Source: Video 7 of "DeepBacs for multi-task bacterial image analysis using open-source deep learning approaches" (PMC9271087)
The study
The authors build image datasets of several bacterial species and use them to train and test existing deep learning networks for tasks such as segmentation, object detection, denoising, artificial labelling and resolution enhancement.

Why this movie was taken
It is part of the denoising tests. Live, untreated E. coli (strain CS01) under an agarose pad express H-NS-mScarlet-I from the native locus; H-NS is a protein that binds the bacterial nucleoid, so the signal (black to orange to pale yellow as it gets brighter) reports the nucleoid, not the cell outline. Confocal images were taken at low laser power. The same recording is shown in four panels: raw (top left), PureDenoise, a parametric method (top right), Noise2Void, self-supervised deep learning (bottom left), and CARE, supervised deep learning (bottom right). CARE was trained on image pairs of chemically fixed cells. The printed clock runs from 0.0 to 258.7 s over 200 frames, about 1.3 s apart. Scale bar 1 µm.

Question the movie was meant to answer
What do the nucleoids of living cells look like over time, and how do the three processed versions compare with the raw recording?

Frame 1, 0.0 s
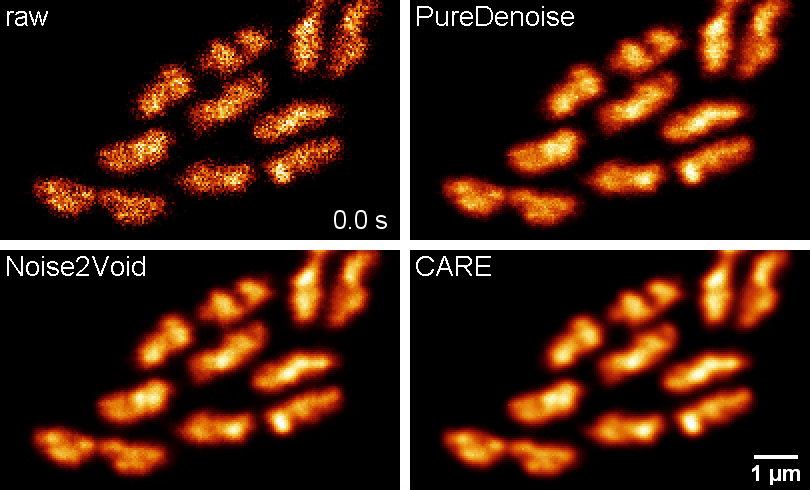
Each E. coli cell here packs a millimetre-long circular chromosome into a nucleoid about 1-2 µm long, with no membrane around it. In other work, supercoiling, the condensin MukBEF, DNA-binding proteins and crowding by the ribosome-rich cytoplasm keep it compact. H-NS is one of these proteins: it binds AT-rich DNA, spreads into filaments, can bridge segments and silences many genes. Made from its native locus, H-NS-mScarlet-I should report where H-NS-bound DNA lies, so brightness reflects both DNA density and H-NS occupancy.

The recording lasts about four minutes, short compared with a cell cycle, so it mainly probes how living nucleoids rearrange, with only a small step of segregation possible.

At the start, H-NS fills elongated nucleoids with uneven density. Most are continuous, with one or more denser regions; one has a compact bright end, perhaps a locally condensed or H-NS-rich domain. Another is split into two lobes by a dim gap, probably sister chromosomes separating, and two more nearly touch end to end, possibly sisters too. The cells are unsynchronised, so such differences probably reflect cell-cycle stage. All three denoised versions keep these lobes and bright regions, which are also discernible in the raw data, whereas the pixel-level grain there is largely photon noise rather than chromosome structure.

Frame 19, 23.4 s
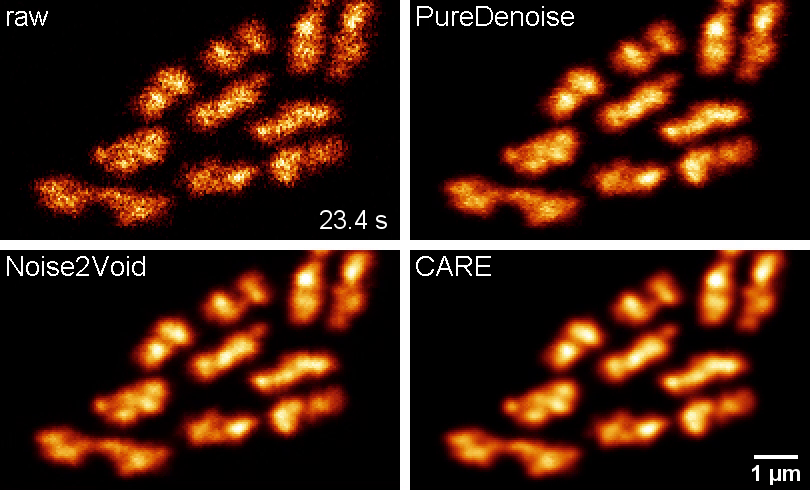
The living nucleoids stay in place but reshuffle their density within seconds, so each behaves as a soft, mobile polymer. The central nucleoid and the broad one at the left each push out a small lobe at one end, first seen at about 10-16 s and present again at 23 s. The lower middle nucleoid keeps the denser end it already had at the start. In the lowest right nucleoid, the compact bright end spreads into a broader lobe as the rest dims, so this domain changes shape without leaving its end. The changes recur across all three denoised versions, including CARE despite its fixed-cell training, and the larger ones show in the raw data.

In other work, DNA segments move subdiffusively over seconds to minutes, and limiting ATP changes that motion, so it is not purely thermal (PMC11538341). Such motion probably dominates here, though H-NS rebinding or DNA leaving the confocal section could contribute.

The two-lobed nucleoid's gap partly fills and reopens, so the earlier reading of separating sisters is less certain; this interval shows no steady segregation.

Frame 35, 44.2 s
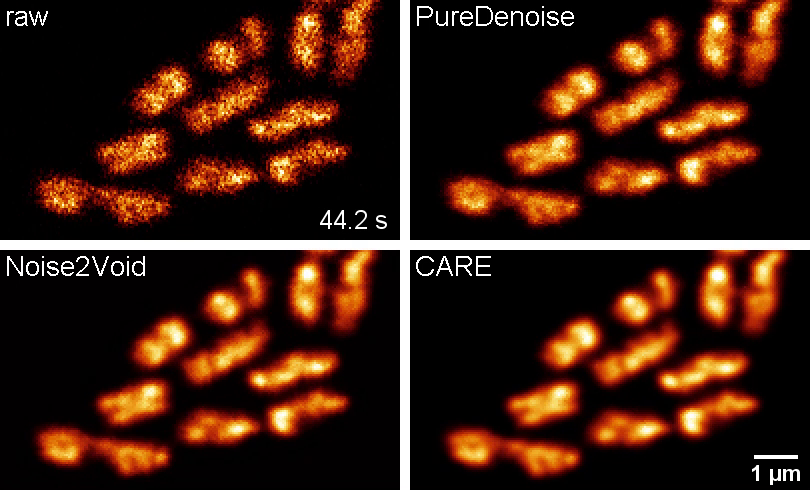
The nucleoids keep redistributing DNA along their length while their overall placement holds, as expected for a flexible polymer confined by the cell. In the tall nucleoid at the upper edge, a second dense region appears near the opposite end by about 30 s and is present again at 44 s, so density moves between several sites rather than settling in one. The central nucleoid loses its bright ridge and becomes more even, and its small end lobe merges into a broader tip. The lowest nucleoid on the right keeps a dense end while the rest thins into a slender arm, probably DNA shifting along the cell or out of focus.

The two-lobed nucleoid now keeps its gap throughout, with one lobe rounding and the other dimming and narrowing. That makes sister chromosomes somewhat more plausible again, but the lobes do not move steadily apart. A faint H-NS bridge still links the end-to-end pair, perhaps unresolved DNA or just optical blur. All three denoised versions show these changes.

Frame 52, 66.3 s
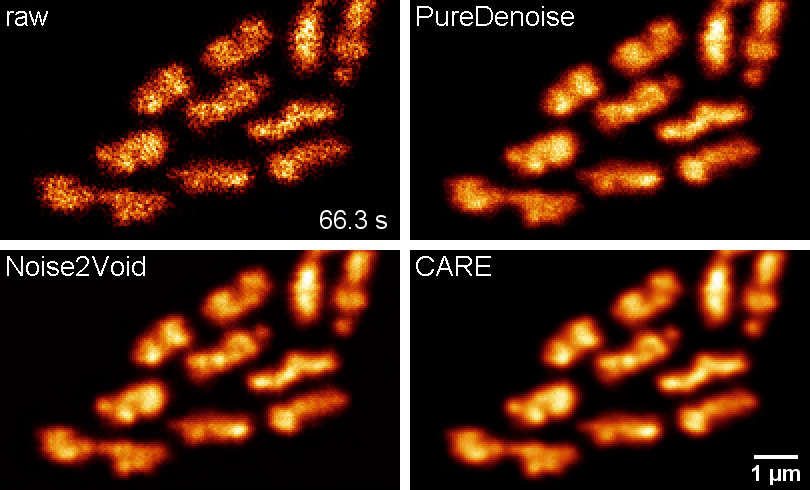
The two-lobed nucleoid rejoins: H-NS-bound DNA begins filling its gap by about 54 s, and by 66 s the lobes form one nearly continuous body with a shallow notch. This weakens the completed-separation reading again. Either one flexible chromosome thins reversibly in the middle, or partly segregated sisters still overlap and are linked; H-NS cannot distinguish these.

The nucleoid at the upper right does the reverse. Its diffuse lower end narrows from about 54 s, and a small lobe stands apart by 62 s and remains at 66 s. This is probably a chromosomal domain reaching into the DNA-poor polar cytoplasm, connected by DNA too thin or out of focus to see. The central nucleoid also regrows a small end lobe, so such protrusions are reversible.

Elsewhere, the tall nucleoid alternates within seconds between two dense regions and one ridge, and the lowest right nucleoid's slender arm thickens again. The end-to-end pair's bridge dims to about half near 51 s and recovers by 62 s. Overall positions hold, so this is still internal rearrangement without net segregation. The denoised versions agree on these larger changes.

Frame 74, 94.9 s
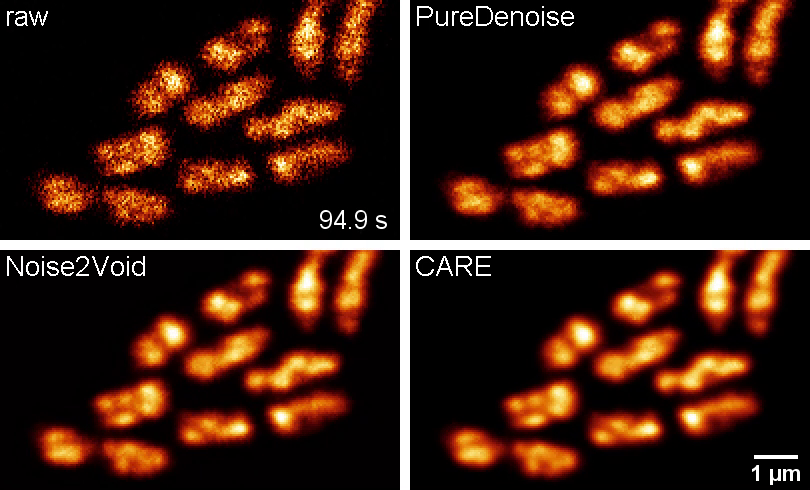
The nucleoids keep trading DNA between their ends, and several open up into lobes and loop-like shapes. In the short nucleoid left of the upper group, density shifts between the two ends until about 81 s. From 86 s H-NS signal concentrates in one end, leaving a dimmer lobe behind a narrow waist. Its neighbour nearer the tall nucleoid, the two-lobed one that had just rejoined, becomes unequal again: the half that was denser earlier compacts while the other thins around a dim centre by 95 s. This is probably local compaction paired with loosening elsewhere, although H-NS redistribution or DNA tilting out of focus would look similar.

The small lobe at the upper right persists behind a narrow neck until about 90 s and then merges back, which supports its being an attached domain. The central nucleoid reabsorbs its tip by about 71 s and begins to narrow near its middle from about 82 s.

The end-to-end pair keeps its bridge through 90 s, but by 95 s it has dropped to about half its earlier brightness. This could be a DNA link thinning, but one late change cannot establish segregation. All three denoised versions show these changes.

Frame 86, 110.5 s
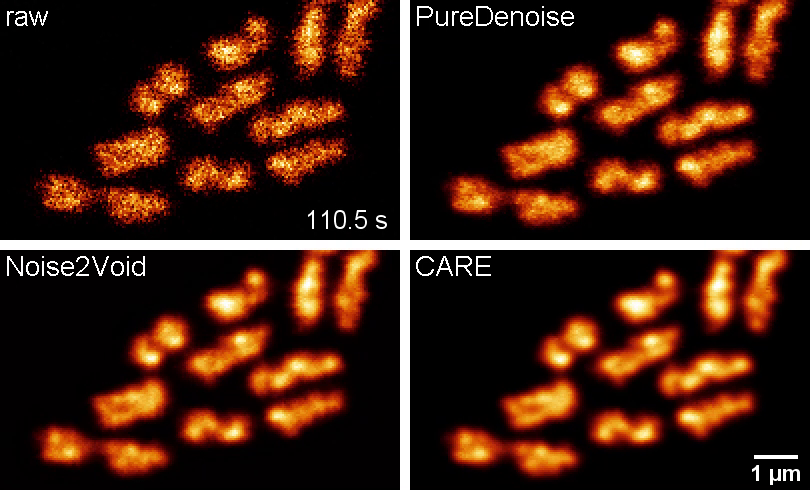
The nucleoids keep exchanging density between their ends, and some of the asymmetries seen at 95 s even out, as expected of local, reversible compaction. In the short nucleoid left of the upper group, the dense end remains brighter through much of the interval, but by 110 s both lobes carry similar H-NS signal on either side of the waist. The central nucleoid gathers density at one end from about 100 s, then shows its densest region toward the other end by 110 s. The nucleoid beside the tall one keeps its dense half, while its loosened, loop-like half narrows into an arm ending in a small knob, probably a chromosomal domain still tethered to the main mass.

The lower middle nucleoid thins near its middle from about 105 s and forms two lobes by 110 s. This resembles early sister separation, but similar gaps have refilled here before.

The bridge in the end-to-end pair flickers but stays faint throughout, at about half its strength before 90 s, so the weakening seen at 95 s has lasted. Less H-NS-bound DNA probably spans this junction or lies in focus, but some signal remains. The denoised versions agree on these changes.

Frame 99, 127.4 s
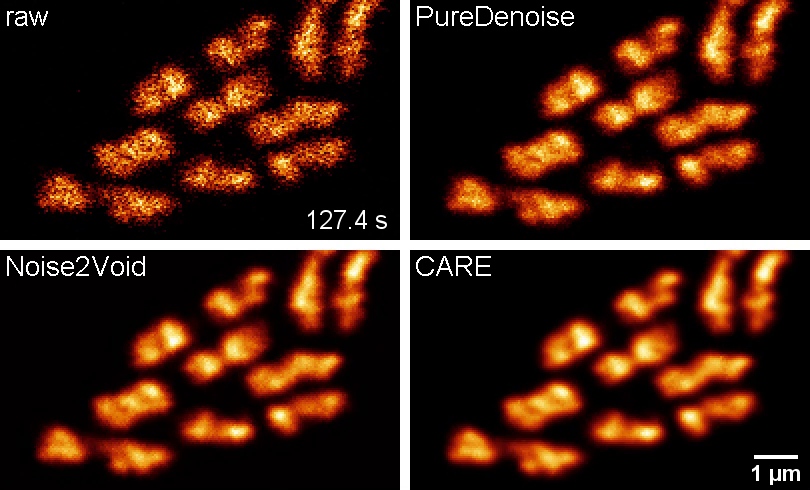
The nucleoids keep remodelling in place, and where one waist closes another opens. The central nucleoid, continuous at 110 s, thins near its middle from about 120 s and by 125-127 s forms two lobes across a narrow, dim waist. Meanwhile the lower middle nucleoid refills its gap and ends as one body with a dense end, so its earlier two-lobed shape was not lasting sister separation. The short nucleoid left of the upper group also largely loses its waist and gathers H-NS signal at one end. The central split could be a similar reversible thinning between compact domains or the start of sister separation; its depletion of DNA near mid-nucleoid is how splitting begins in other work (PMC12187137), but one short episode cannot decide.

Beside the tall nucleoid, the dense half dims and the knobbed arm broadens, consistent with DNA decompacting or moving out of focus. The lowest right nucleoid keeps its long-standing dense end and sets it off behind a waist. The end-to-end pair remains separated by only faint signal, without steady movement apart. The denoised versions agree on these changes.

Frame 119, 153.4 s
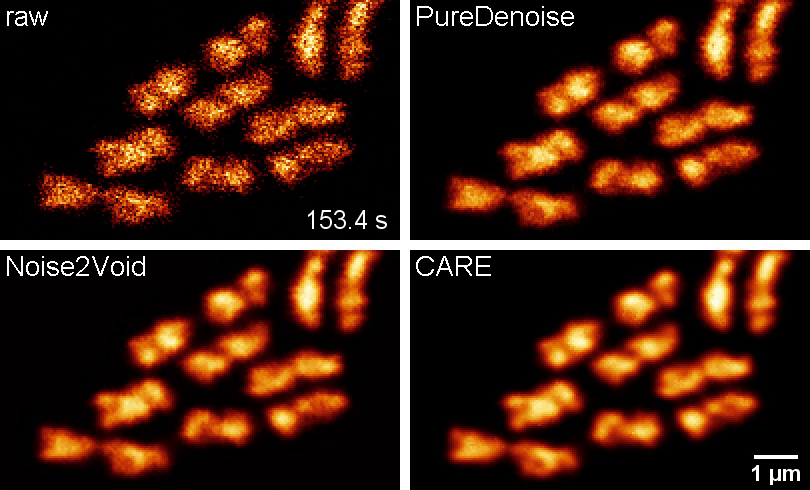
The nucleoids continue to swap compact and open states in place, while the central one only partly refills its split. H-NS signal returns to the central waist from about 131 s and is strongest near 144-148 s, but a waist remains and has deepened again by 153 s. Two dense domains are therefore still evident, about 0.8-0.9 µm apart. This fits a flexible stretch whose DNA content fluctuates, or sisters that are only partly individualised; it does not fit completed separation.

The lower middle nucleoid keeps its denser end through about 147 s and becomes more even only near 151-153 s. Beside the tall nucleoid, the arm curls into a hook at 131 s, broadens by 140 s, and is again a small lobe next to a rounded, dense half at 153 s. The same domain thus seems to compact and loosen repeatedly, probably while still tethered. The broad nucleoid at the left opens a dim centre around 140 s, then refills it.

In the end-to-end pair, the link strengthens again from about 130 s, though not to its level before 90 s. It now tapers mainly from the outer partner rather than the inner one, so DNA at this junction, or its focus, is still shifting. The denoised versions agree on these larger changes.

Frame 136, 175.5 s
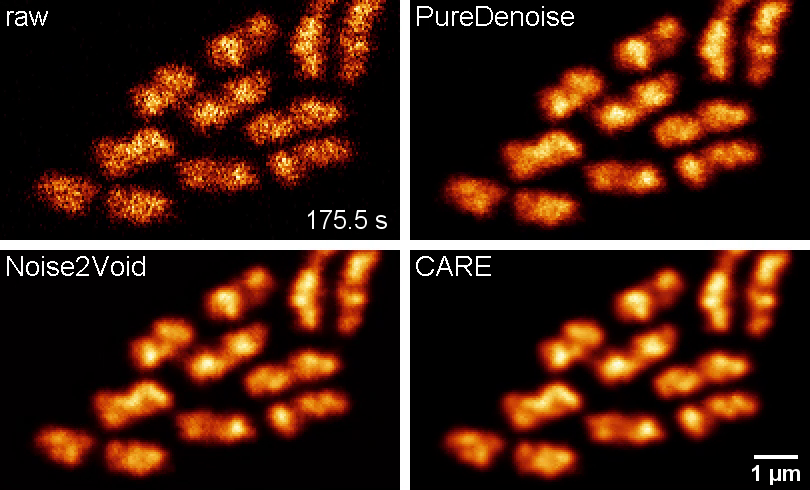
The central nucleoid settles into a two-domain shape: its waist deepens from about 156 s, narrows most near 164 s, and thereafter fluctuates at roughly half the displayed brightness of the lobes without fully clearing or refilling. H-NS-bound DNA therefore still spans the waist, and the lobes do not move apart. Compact domains joined by a thin stretch, or linked sisters, would both fit this longer persistence.

The short nucleoid left of the upper group evens out around 164 s, then bends into two offset lobes at 175 s. The nucleoid just above the lowest right one changes from a tapered body to two lobes across a waist; it has also lengthened, to about 2.15 µm from about 1.85 µm in the first 23 s, so DNA has spread along the cell as the middle thinned. The lower middle nucleoid keeps its denser end while its other half spreads out.

In the end-to-end pair, the faint link weakens near 164 s, returns by 168 s and is almost absent at 175 s, when both facing ends look blunter. Its DNA has probably retracted or left focus, but earlier recoveries argue against calling this final segregation. The denoised versions agree on these changes.

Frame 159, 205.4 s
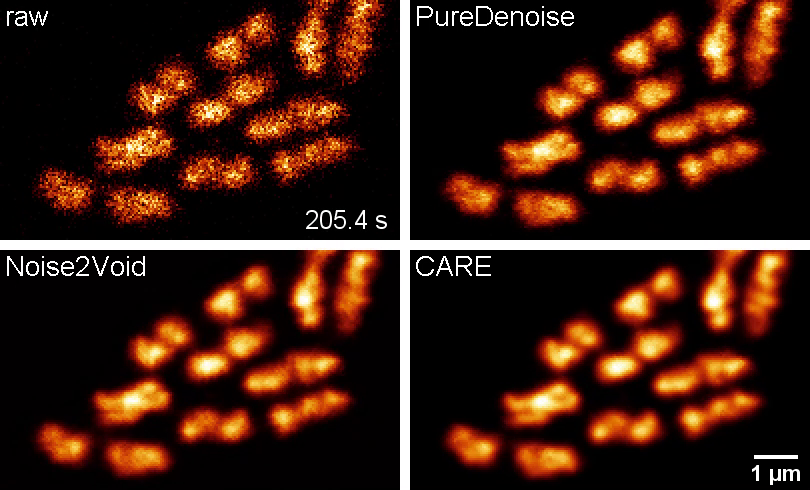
The central nucleoid holds its two-domain shape throughout this interval. H-NS signal in its waist fluctuates at about half the displayed brightness of the lobes and is slightly lower near 187 and 198-205 s. This persistence makes partly segregated sisters somewhat more plausible, but DNA still spans the waist and the lobes stay about 0.9 µm apart, so a thin stretch between compact domains remains possible.

The end-to-end pair's link fades from about 180 s and does not recover, down to about a tenth of the lobes' brightness by 205 s. The facing end of the inner partner now lies about 0.25 µm farther back than at the start. This is the longest loss of the link so far, consistent with DNA retracting, though DNA below or outside the focal section could be missed.

The lower middle nucleoid passes through an open, arched shape and its lobes become more alike by 205 s. The short one left of the upper group repeatedly closes and reopens its cleft. The broad left nucleoid gathers H-NS signal into a dense spot near its middle from about 195 s. The beaded upper-right nucleoid becomes more even from about 195 s, and the lowest right one's dense end weakens after 200 s, probably through local decompaction or DNA moving through focus. The denoised versions agree on the larger changes.

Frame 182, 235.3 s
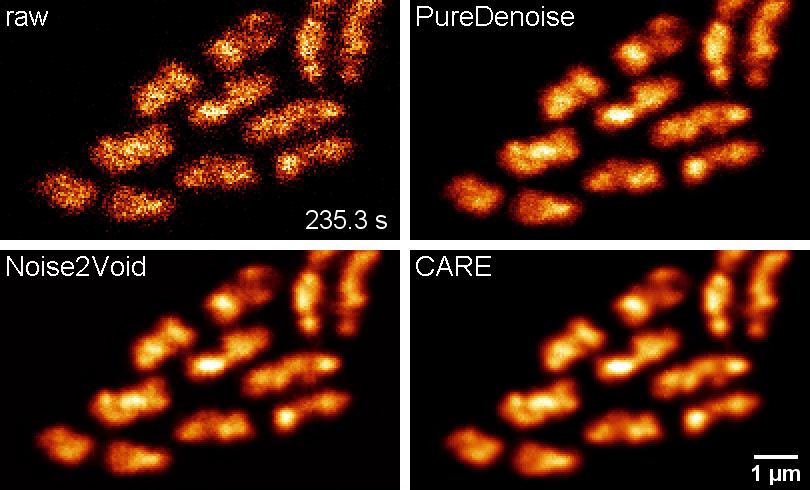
The central nucleoid partly refills its waist. H-NS-bound DNA returns there by about 211 s, the waist narrows again around 221-226 s, and by 235 s it has refilled again, giving one continuous body with a very dense end and a remaining constriction. Completed sister separation is therefore unlikely, but compact domains joined by a stretch of fluctuating DNA content and linked, partly segregated sisters both remain possible.

The broad left nucleoid keeps a compact, H-NS-rich focus near its middle throughout. Unlike most local densities here, which fade within about 5-10 s, it stays at almost the same place, so it probably marks a more stably condensed domain or an H-NS cluster.

The end-to-end pair stays apart with only trace signal between its facing ends. The lower middle nucleoid opens into an arch, pinches into unequal lobes near 225 s and then rejoins. The short nucleoid left of the upper group loses its cleft by 216-221 s and regains a bent waist by 235 s. Beside the tall nucleoid, the loose half dims and spreads around a dark centre while its partner half stays dense. The tall nucleoid begins to set off a small lobe at its end from about 227 s, and the lowest right nucleoid compacts one end from about 230 s. All three denoised versions share these changes.

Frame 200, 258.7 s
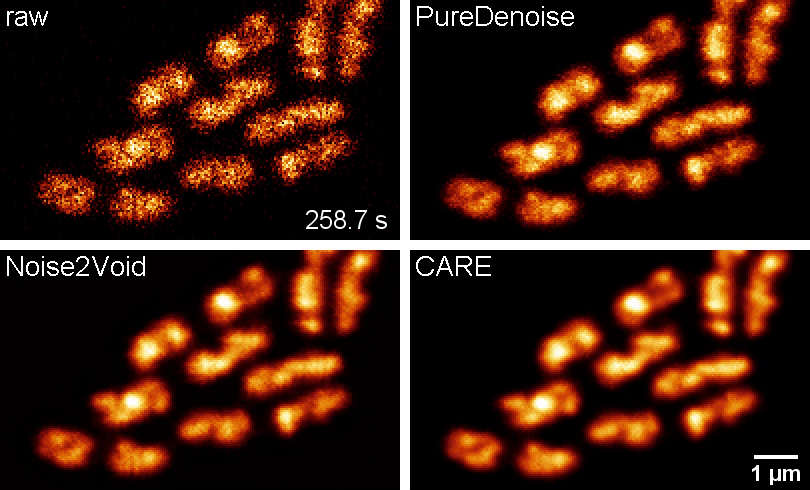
The nucleoids remodel to the end, and the central one stays joined: its very dense end persists to about 251 s, then spreads as the waist fills, leaving a continuous, bent body by 259 s. DNA thus returns to a stretch that had been thin for much of the recording, which argues against completed sister separation without showing whether one chromosome or linked sisters lie there. The nucleoid just above the lowest right one shows a waist at 243 s that fills by 255 s, leaving a fairly even rod that keeps its greater length.

Beside the tall nucleoid, the loop-like half draws in to a knobbed arm while its partner brightens. The broad left nucleoid keeps its mid-body focus, now rounder, and extends a slender arm at one end, probably compact DNA beside loosened DNA, though focus could contribute. The tall nucleoid's small end lobe nearly detaches, much as the upper-right one's did earlier.

The end-to-end pair still shows no clear link, so its gap has stayed open for over a minute, with the inner partner's facing end about 0.3 µm behind its starting place. That is the clearest lasting change in the group, but without a membrane marker or other focal planes it is not proof of segregation. The denoised versions agree on these larger changes.

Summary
Each E. coli cell folds its chromosome into a membraneless nucleoid. In other work, supercoiling, DNA-binding proteins and cytoplasmic crowding keep it compact, while ATP-dependent activity agitates it (PMC11538341). Here H-NS-mScarlet-I marks H-NS-bound DNA, and the nucleoids stay within about 0.2 µm of their places while rearranging inside. Most density patterns fade within about 5-10 s, yet some asymmetries last: the lowest right and lower middle nucleoids keep the same denser end almost throughout. The initially two-lobed nucleoid rejoined by 66 s, then became unequal again. A small lobe at the upper right stood apart from 62 s to about 90 s, then merged back. Slower changes run beneath this. The central nucleoid was nearly continuous until about 82 s, then developed a waist that was deepest at about 155-210 s and only partly refilled until the last seconds. The nucleoid above the lowest right one lengthened from about 1.85 to 2.15 µm. The end-to-end pair's link weakened near 93 s, partly recovered at about 130-172 s, then faded from about 180 s and stayed lost. Reversible compaction and loosening probably dominate, with some DNA moving through focus; separation is suggested only in the pair.

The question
Partly answered. Living nucleoids look like soft, uneven bodies whose lobes, waists and dense regions change within seconds, over slower changes lasting minutes. Compare the central nucleoid at 66.3, 127.4, 205.4 and 258.7 s, or the pair at 0 and 258.7 s. The larger changes are discernible in the raw recording and in all three processed versions. PureDenoise keeps the most grain, while Noise2Void and CARE are similarly smooth, CARE slightly smoother, and CARE still follows the movement despite its fixed-cell training. The movie cannot rank their accuracy: all share one noisy input, with no low-noise reference, so the finest details remain uncertain.

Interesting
1. The central nucleoid changes from one body to two domains about 0.9 µm apart, whose waist keeps roughly half the lobes' displayed brightness and refills partly. Compact domains joined by a flexible stretch, or partly segregated, linked sisters, could do this. In other work, nucleoids become bilobed as sister chromosomes individualise partway through replication (PMC3749930). I am confident the change lasts, but not of its cause. Labelling origin and terminus loci, with a DNA dye and z-stacks, would distinguish them.

2. A compact H-NS-rich focus appears near the middle of the broad left nucleoid from about 195 s and stays there to the end, far longer than the usual fluctuations. It could be local DNA compaction or H-NS clustering. Imaging H-NS with a second DNA marker, and mutants defective in H-NS oligomerisation, would help; ATP depletion would test for active agitation.

3. In the end-to-end pair, the facing end of the inner partner draws back by about 0.3 µm, while the two outer ends move only about 0.1 µm and both nucleoids shorten slightly. This suggests nucleoid contraction more than the partners moving apart, perhaps after a DNA link is lost. Confidence is moderate: the gap stays open for over a minute, but the link had recovered before. Longer imaging with membrane and FtsZ markers would show whether they share a dividing cell.

